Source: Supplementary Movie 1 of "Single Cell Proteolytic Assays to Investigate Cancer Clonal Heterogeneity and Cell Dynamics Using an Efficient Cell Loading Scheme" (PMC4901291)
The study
The authors build a chip for measuring the proteolytic activity of individual cancer cells from small samples, and use it to compare cells within and between clones and over time.

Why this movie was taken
It documents the cell loading step, before any protease assay. The cells are MDA-MB-231 human breast cancer cells in suspension. Imaging is transmitted light with no fluorescent marker, so grey levels report no activity. One view shows a square chamber (200 x 200 µm, 100 µm deep by design) moulded in gas-permeable PDMS on glass. The chip also has a main channel that carries the cell solution and a vacuum channel that surrounds the chambers, to which negative pressure (about 0.1 atm) is applied. Which outline in the frame is which channel is not labelled. No clock, scale bar or frame interval is given, and many frames are repeats; the text at the top is a screen-recorder watermark.

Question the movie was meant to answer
What happens to air, liquid and cells in and around a chamber during the vacuum loading procedure?

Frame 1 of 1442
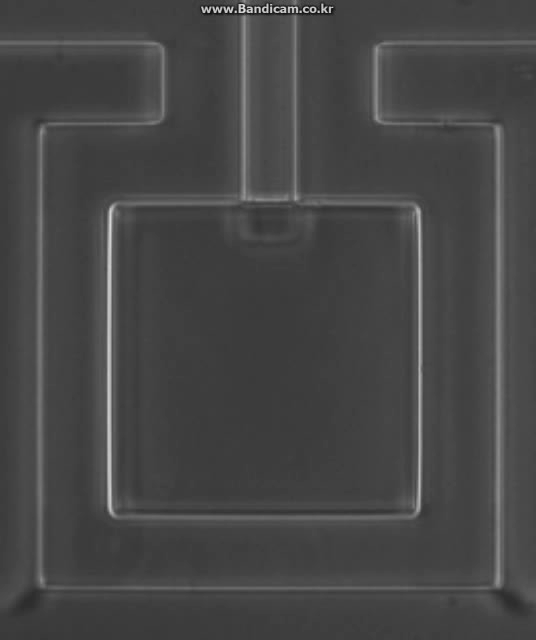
The system is a dead-end trap for suspended breast cancer cells. A single narrow neck opens into the square chamber and presumably leads to the main channel, out of view. The outline that wraps the other three sides and stops short of the neck is probably the inner edge of the vacuum channel, leaving a thin PDMS wall between. PDMS passes gas far more readily than liquid water, so suction should draw trapped air through that wall, and medium should advance through the neck to replace it. MDA-MB-231 cells normally adhere and spread, but in suspension they round up to roughly 15 µm. The neck, about 35 µm wide if the chamber is 200 µm, would let them through, carried passively by the flow rather than by migration. Isolating a few cells in a small volume would later let the protease they release or display build up to a measurable level.

The experiment asks whether air leaves, liquid enters and cells follow. At present no cell is visible in the chamber or neck, and the chamber is uniform, with no liquid front crossing it. It is probably still air-filled. The faint rounded outline just inside the mouth could be a meniscus pinned at the opening, or only out-of-focus edges of the neck; one frame cannot decide.

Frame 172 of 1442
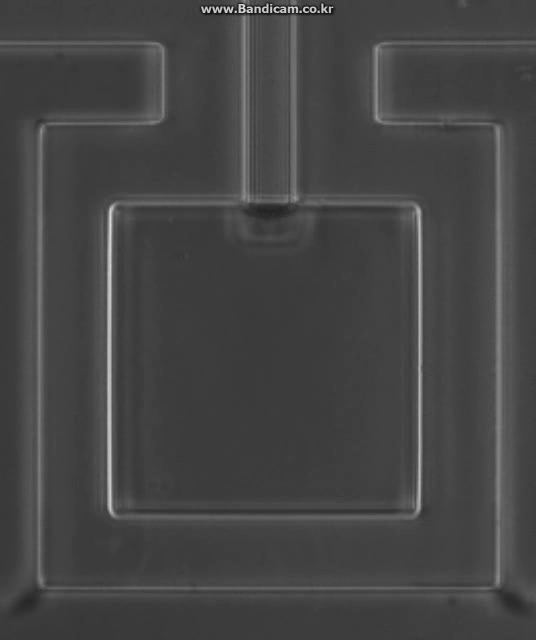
Medium has filled the neck and stopped at its opening into the chamber, where the air ahead of it still occupies the space. The front crossed the neck as a dark curved band and reached the mouth by about frame 121. It was concave, its edges leading along the walls, so the medium wets them; capillarity, perhaps with push from the main channel, probably brought it this far. At the abrupt widening that help is lost: the meniscus pins on the corners, a passive stop valve, and it waited there still concave.

Suction seems to start only afterwards, at about frames 142-154. The surrounding outline draws outward, widening by about 0.5 µm across while the chamber walls hardly move, which also supports reading it as the vacuum channel. The meniscus then flattens and now bulges slightly into the chamber. That order suggests that suction drives this step, although such a small advance could come from lower air pressure or slight compression without proving gas removal.

The rounded outline inside the mouth was there before the front arrived, so it was an optical effect of the neck, not a meniscus. No cell has come in with this first liquid.

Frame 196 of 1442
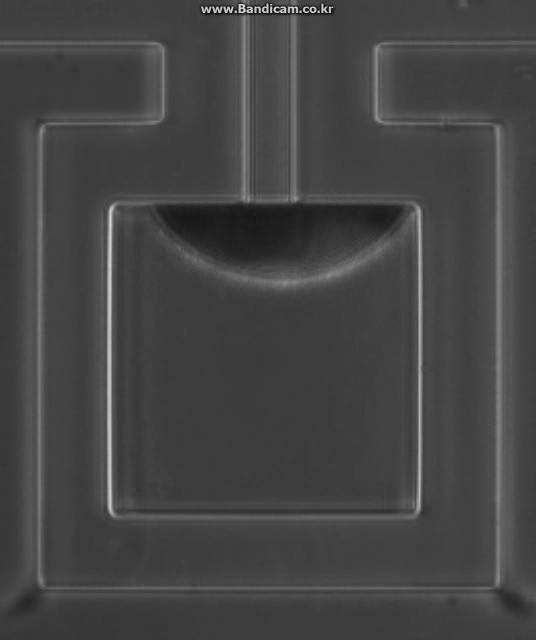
The medium has broken through the stop at the neck and is displacing the chamber's air. The liquid cap first swelled slowly on the mouth's corners into a rounded bulge, then let go, spread abruptly along the neck-side wall and slowed again. A surge like this is expected: the bulge resists most when most sharply curved, and once it widens, its surface tension opposes entry less.

The liquid spread sideways more than forward, meeting the wall at a shallow angle, so wetting probably helped. One edge has nearly reached a side wall while the other lags, perhaps from uneven wetting.

The cap covers roughly 15% of the chamber's area. Slight compression alone now seems a weaker explanation, and air loss through the PDMS more likely, though the volume is uncertain: the dark cap suggests a sloping surface that may not span the full depth. No cell has entered with this liquid.

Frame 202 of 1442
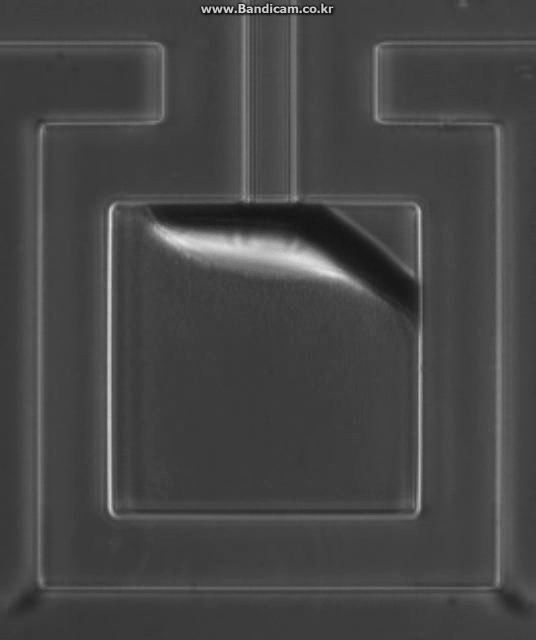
The medium has caught the nearer side wall and been pulled into that corner by capillarity, so it now wets the chamber unevenly. The advancing edge touched the wall and ran abruptly down it, then slowed. The opposite edge stayed pinned on the neck-side wall, while the middle of the front flattened and drew back slightly. Much of this step therefore looks like surface tension redistributing liquid already inside, and adds little evidence for air loss.

A clear triangle then opened in the corner, bordered by a dark diagonal band. Liquid there probably now spans floor to roof and transmits light straight through, while the band is its tilted surface bending light away. This supports the earlier suspicion that the cap did not fill the full depth. It may have clung to one surface, perhaps the glass, until the corner helped it bridge to the other.

Air still occupies most of the chamber, and no cell is visible.

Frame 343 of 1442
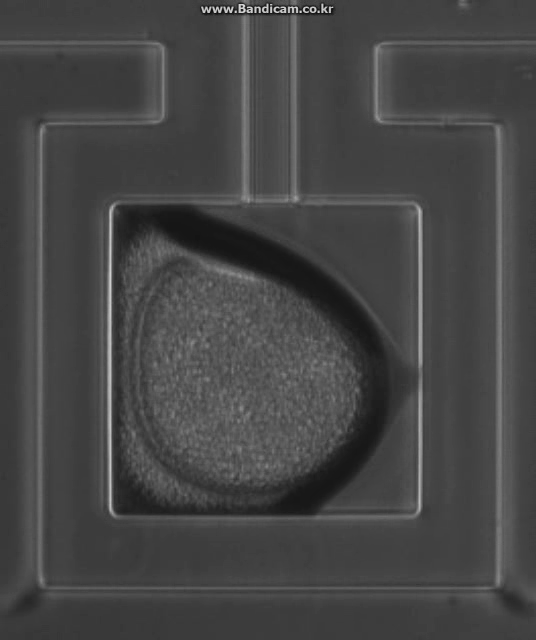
The medium is now closing around the air and turning it into a bubble, by creeping along the chamber's edges rather than advancing as one front. A thin wedge ran down the nearer side wall to the far corner and along the far wall. On the opposite side a second wedge ran down from the neck-side corner, and the two met to ring the air. Such edges draw in a wetting liquid by capillarity. The far corner then filled to full depth, and its clear region spread toward the one nearer the neck, narrowing the bubble's hold on that side wall to a faint, pointed bridge.

Clear, probably full-depth liquid covers roughly a quarter of the chamber. Compressing the air that much would take about a third of an atmosphere, far more than capillarity should supply, so loss through the PDMS is now the better explanation.

Fine grain, coarsening within the air region, is probably water vapour condensing as microdroplets on the floor or roof. The grains are far smaller than MDA-MB-231 cells. The neck now opens into continuous liquid, a path cells could follow, but none has entered.

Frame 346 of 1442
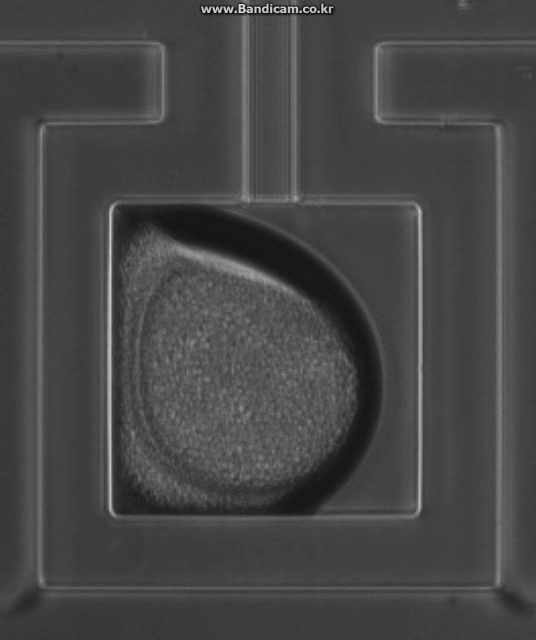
The trapped air has just let go of the side wall and recoiled into a rounder bubble, driven by surface tension. At the last frame a narrow, pointed bridge still tied it to that wall between the two liquid-filled corners. Within a few frames the point vanished and the liquid in the two corners merged into one continuous body along the wall, leaving the bubble a smooth arc.

As the point retracted, the bubble's neck-facing side bulged outward and its edge on the neck-side wall slid a little toward the mouth. Air therefore mostly shifted position rather than left, and this step adds little evidence for loss through the PDMS. The edge on the far wall barely moved, so it is probably pinned there.

The grainy, presumably condensed layer persists under the remaining air. No cell has entered.

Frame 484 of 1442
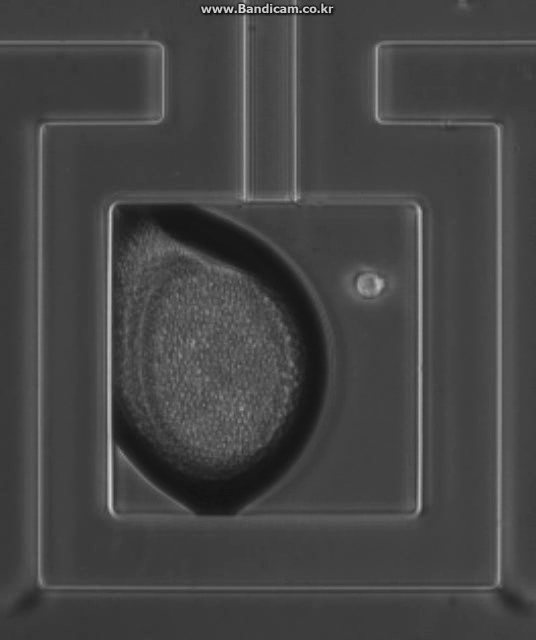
The first cell has been carried into the chamber by the liquid replacing the shrinking bubble. It passed down the neck, entered quickly, then slowed sharply as the stream widened, drifting toward the open side wall. The bubble next to the mouth probably steered it that way. It stays round and refractile, about 17 µm by the design scale. With no spreading, and a speed that fell on leaving the neck, it was transported passively rather than crawling.

Air has fallen from roughly three-quarters of the chamber area to just over half. Compression alone would take nearly an extra atmosphere, so loss through the PDMS is now strongly favoured. The bubble's open side retreated steadily, but the second far corner filled abruptly, probably by capillarity. Liquid then narrowed the bubble's far-wall contact from both sides, so any pinning there was temporary. The grain coarsened somewhat under the remaining air, consistent with growing condensed droplets, though focus may contribute.

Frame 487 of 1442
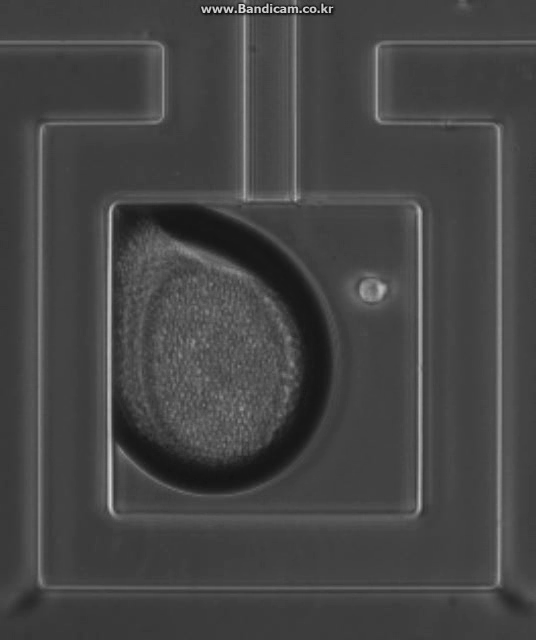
The trapped air has snapped off the far wall and recoiled into a rounder bubble, repeating its earlier release from the open side wall. Liquid closing in from both sides had narrowed the last contact to a neck. Within about two frames that neck vanished, and the two liquid-filled far corners joined along the wall. The bubble still holds the neck-side wall and the remaining side wall. Its far edge withdrew roughly 12 µm while its open side bulged by about 4 µm, so surface tension mainly redistributed the air, and this step adds little evidence for loss through the PDMS.

The cell shifted about 4 µm toward the far wall, probably carried by liquid moving into the vacated space, though continuing inflow could contribute. It stayed round, with the same small bump on one side, perhaps a bleb or attached debris. Individual grains kept their places as the bubble recoiled, supporting droplets stuck to the floor or roof.

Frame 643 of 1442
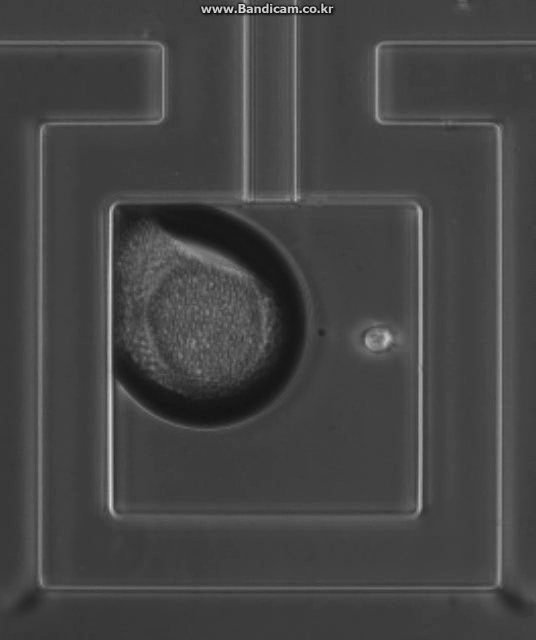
The bubble is now losing air steadily, without snapping from wall to wall. It falls from just over half to roughly 40% of the chamber area. Its far edge withdrew about 42 µm and its open side about 17 µm, with no bulge elsewhere, so unlike the recoils this is net air loss, best explained by escape through the PDMS. Its contact slid along the side wall but barely moved on the neck-side wall, where it is probably pinned. Newly wetted areas carry no grain, as expected if condensed droplets merge into the medium.

The cell drifted about 32 µm toward the far wall, slowing, then essentially stopped while the bubble kept shrinking. A much smaller dark particle nearer the bubble continued the same way, so liquid was still moving. The cell has probably settled onto the floor, where flow is slow and friction or weak attachment can hold it, although it may simply lie in quieter liquid. It remains round, without visible spreading. No second cell has entered.

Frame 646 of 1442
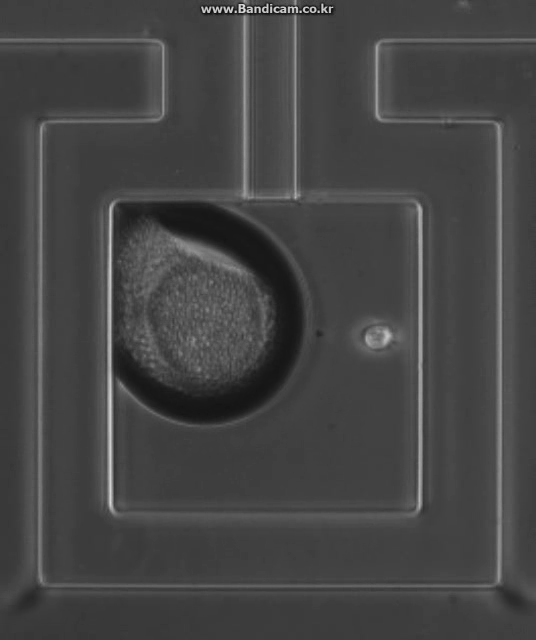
The system has barely changed: the bubble still holds its two walls and its open side has withdrawn by only about 1-2 µm, consistent with the continuing slow air loss through the PDMS but too little to add evidence. The chamber, neck, bubble and cell all shifted together by about 2 µm, so that common motion came from the stage or optics rather than from flow or cell migration.

Relative to the chamber, the small particle beside the bubble moved about 3 µm toward the far wall and slightly toward the retreating bubble, suggesting that medium is still filling the vacated space. The cell kept its place to within about a micrometre. That supports the idea that it rests on the floor, although its different position in the flow could also explain the contrast. It remains round, with no sign of spreading, and no second cell has entered.

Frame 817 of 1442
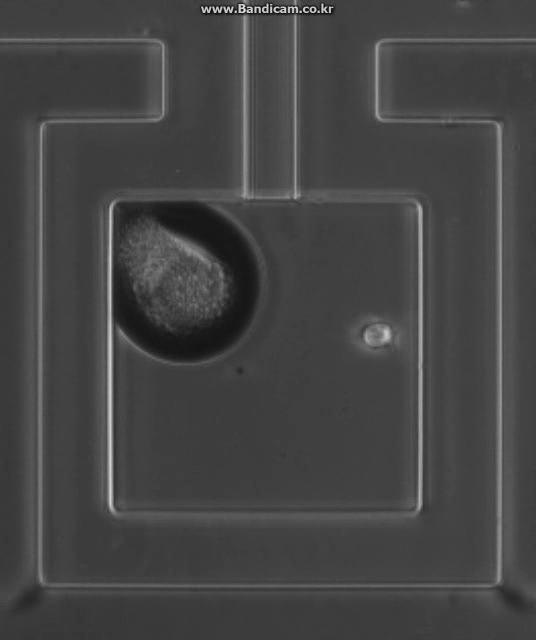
The bubble keeps losing air through this interval and is being squeezed into the corner between the neck-side wall and one side wall. It falls from about 40% to slightly over 20% of the chamber area. Its far edge retreats about 40 µm and its open side about 29 µm, at a fairly even pace without snaps or bulges, as expected for gas continuously permeating the PDMS toward the vacuum. Contact with the neck-side wall now slides roughly 10 µm toward the corner, so the pinning I suggested there was only partial or temporary. Areas it vacates again show no grain.

The small particle first drifts toward the far wall, then curves after the retreating bubble, tracing medium that is probably entering through the neck and sweeping around into the freed space. The cell stays within about 1-2 µm of its place, which further supports a settled cell, although it may lie outside the main stream. Its outline changes slightly, perhaps through blebbing or turning, but it does not spread. No second cell has entered.

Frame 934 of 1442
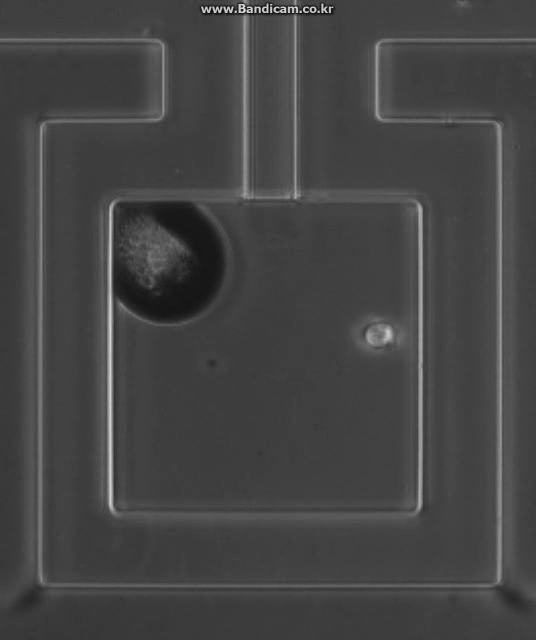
The bubble keeps dwindling into its corner as its air escapes, probably through the PDMS, falling from slightly over 20% to about 13% of the chamber area. Its far edge retreats about 25 µm and its open side about 22 µm, smoothly and at nearly the earlier pace per frame. Each frame now removes less area, as expected if a smaller bubble has less contact with PDMS to leak through. At about 75-80 µm across, it is narrower than the chamber's 100 µm depth, so it may no longer span floor to roof, and area is a weaker guide to volume. The remaining grain suggests that it still touches at least one of them.

The small particle drifts about 18 µm toward the bubble's side wall, tracing medium into the vacated space; its blurring suggests some movement in depth. The cell shifts only about 1 µm, stays round, and still appears settled or sheltered from this flow. No second cell has entered.

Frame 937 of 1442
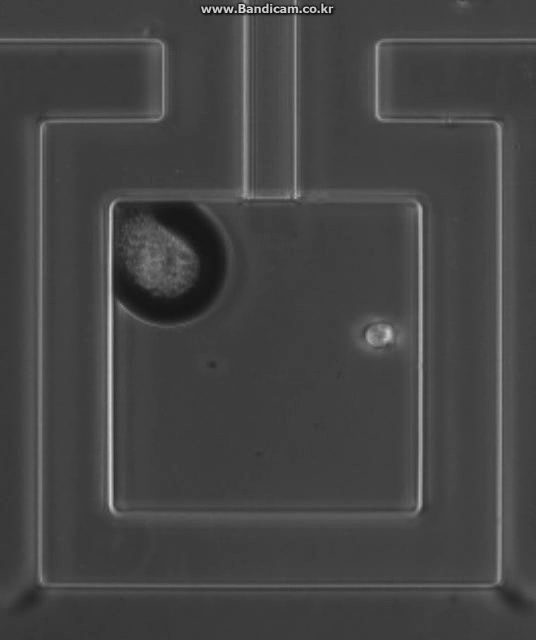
The bubble has probably just let go of the floor or roof and recoiled into a more compact shape, a vertical version of its earlier snaps off the side and far walls. Within about two frames, the ragged, uneven grain inside it became a fuller patch with a smooth, rounded margin. The bubble's open side and far edge bulged outward by only about 1-2 µm, while its contacts with the two walls hardly moved. Losing a last narrow contact would let surface tension shorten the bubble vertically and widen it slightly, without any air entering. The cell and chamber edges look equally sharp before and after, so refocusing is an unlikely cause.

If so, the bubble probably still bridged floor and roof at the previous frame, despite being narrower than the chamber's depth. The surviving grain suggests condensed droplets on the remaining surface, though which one is unclear. The small particle shifted by only about 1 µm, and the cell stayed round and in place.

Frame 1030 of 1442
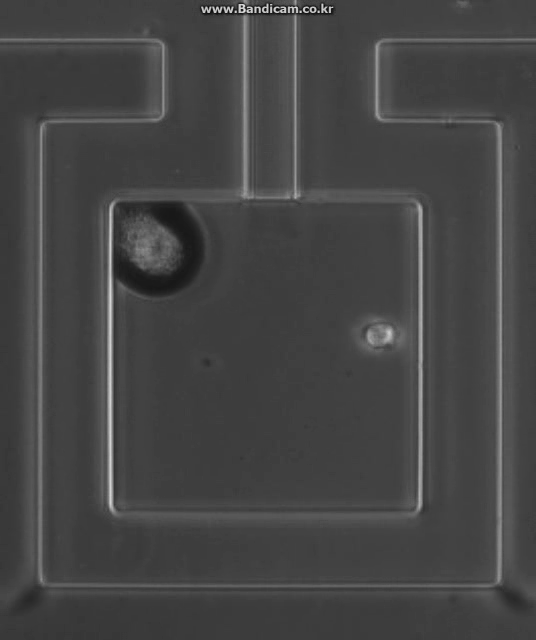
The bubble goes on losing air, shrinking smoothly in its corner from about 13% to 8% of the chamber area. Its far edge retreats about 19 µm and its open side about 15 µm, with no snap or recoil. Contact slides faster along the side wall than along the neck-side wall, so the neck-side contact still lags.

Escape through the PDMS remains the likely main route, since the bubble still touches two walls. At roughly 60 µm across, its tighter curvature should also raise its internal pressure, favouring escape through PDMS and some dissolution into the medium. The grain shrinks with the bubble and leaves none behind, consistent with condensed droplets on whichever surface it still touches.

The small particle moves only about 3 µm toward the bubble's side wall, suggesting weaker flow there as less volume needs replacing. The cell stays put and round, unspread, consistent with having settled. No second cell has entered, although the path through the neck is clear.

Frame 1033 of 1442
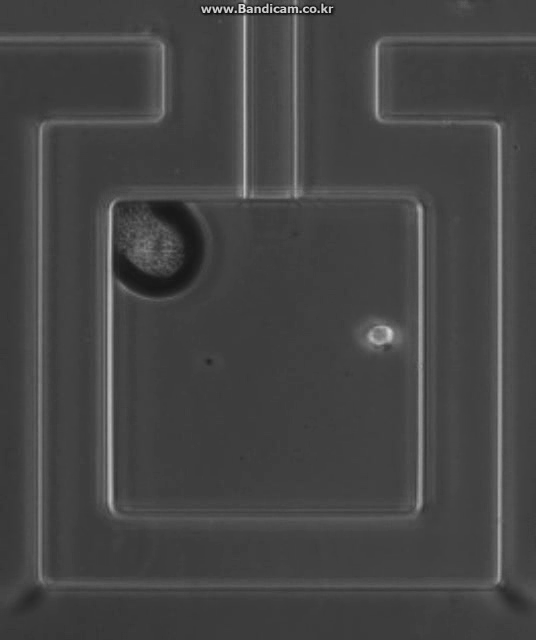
The system itself has barely changed. A shift in focus explains most of the new appearance, because the chamber walls, neck, cell, particle and bubble all change sharpness together. The bubble keeps its contacts with both walls, and its edges stay within about 1 µm, too little to show either further air loss or growth.

The cell's bright centre has become a darker centre with a bright rim. That probably reflects a different optical section through the same rounded cell, not swelling, spreading or death, and it stays in place. The grain resolves into finer points, still consistent with condensed droplets on a surface, but this shows that focus alone can alter its texture. Apparent coarsening earlier is therefore weak evidence for droplet growth.

The particle's shift of about 1 µm is too small to indicate flow. A faint speck just inside the mouth may be debris brought into focus or newly arrived; it is far too small to be a second cell.

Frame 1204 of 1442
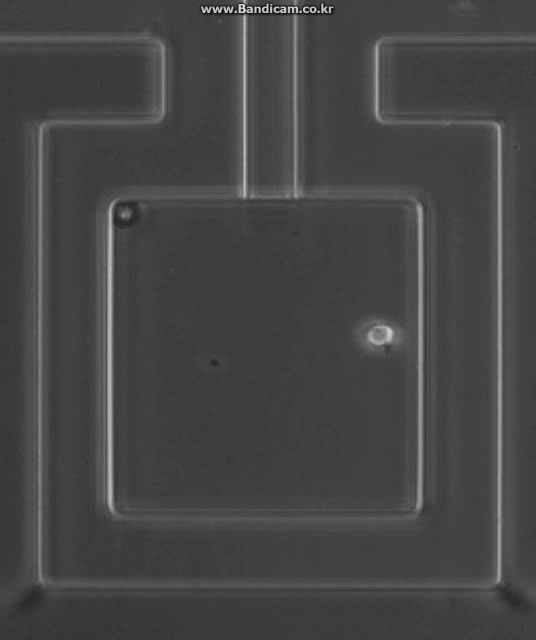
The chamber is almost completely filled: the last air has shrunk from about 8% to under 1% of its area, leaving a corner remnant roughly 18 µm across, about as wide as the cell. Both margins retreat without snapping or recoiling, and they move faster toward the end. A shrinking bubble has more surface for its volume and a higher internal pressure from curvature, so both should speed its loss through the PDMS and, probably, by dissolving into the medium. The earlier lag on the neck-side wall has gone, and the remnant is now nearly round, perhaps barely touching the walls. The grain disappears with the receding air.

The particle drifts only about 3 µm, now away from the bubble's side wall, so it no longer traces refilling; weak circulation or Brownian motion could explain this. The cell remains round and in place, and no second cell enters. With little air left to replace, the inflow that delivers cells should be nearly spent.

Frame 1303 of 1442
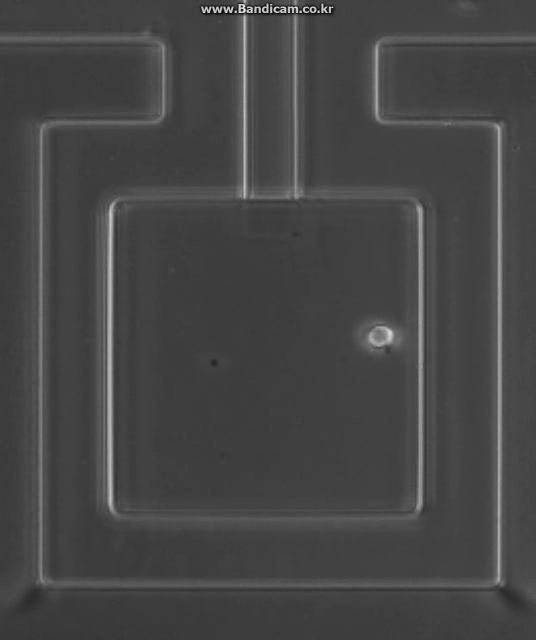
The last air has gone and the chamber is now completely filled with medium. The corner remnant, about 18 µm across, shrinks to a few micrometres within some 17 frames and is no longer visible soon afterwards. This fast finish fits the surface-tension effect noted earlier: curvature could add up to roughly 0.15 atm to a bubble that small, driving its gas into the PDMS and surrounding medium. The frames cannot separate these two routes, but complete disappearance rules out compression alone.

Suction then seems to be released. From about frame 1285 the vacuum-channel outline moves back inward by roughly 0.7 µm across, to the spacing it had before suction began, while the chamber walls hold still. Air does not return, as expected once no gas pocket is left to expand.

With no air left to replace, inflow appears to have stopped. The particle and the speck near the mouth stay within about 1 µm, and the particle has probably settled. The single cell remains round, unspread and in place, so this loading has trapped one cell passively.

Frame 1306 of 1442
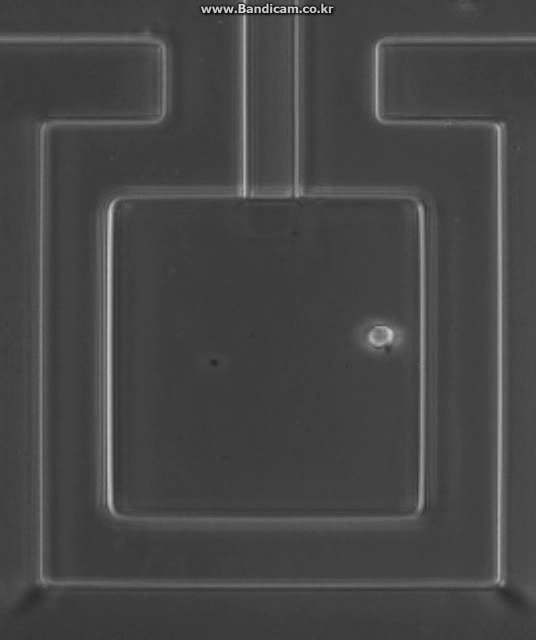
The loaded chamber is suddenly pressurised and swells. Both side walls move outward within about two frames, widening the chamber by about 1.6 µm, and the far wall moves outward too. The cell stays where it was, so this is not a stage shift, and the much larger focus change seen earlier did not widen the chamber. Soft PDMS yielding to pressure that reaches the chamber through the neck is the best explanation. The authors' caption says that after loading, the cell solution is driven down the main channel toward further chambers, so that push probably causes it.

A swollen chamber must take in a little medium, and two or three very faint specks, probably debris, seem to step away from the neck by a few micrometres, as such inflow would carry them. The cell and the larger particle hold position to within about 1 µm, which supports the idea that both rest on the floor, without showing that the cell has attached.

No air returns in the corner where the bubble vanished. The cell stays round, and the dark bump beside it persists, so attached debris now seems likelier than a bleb, which would normally come and go.

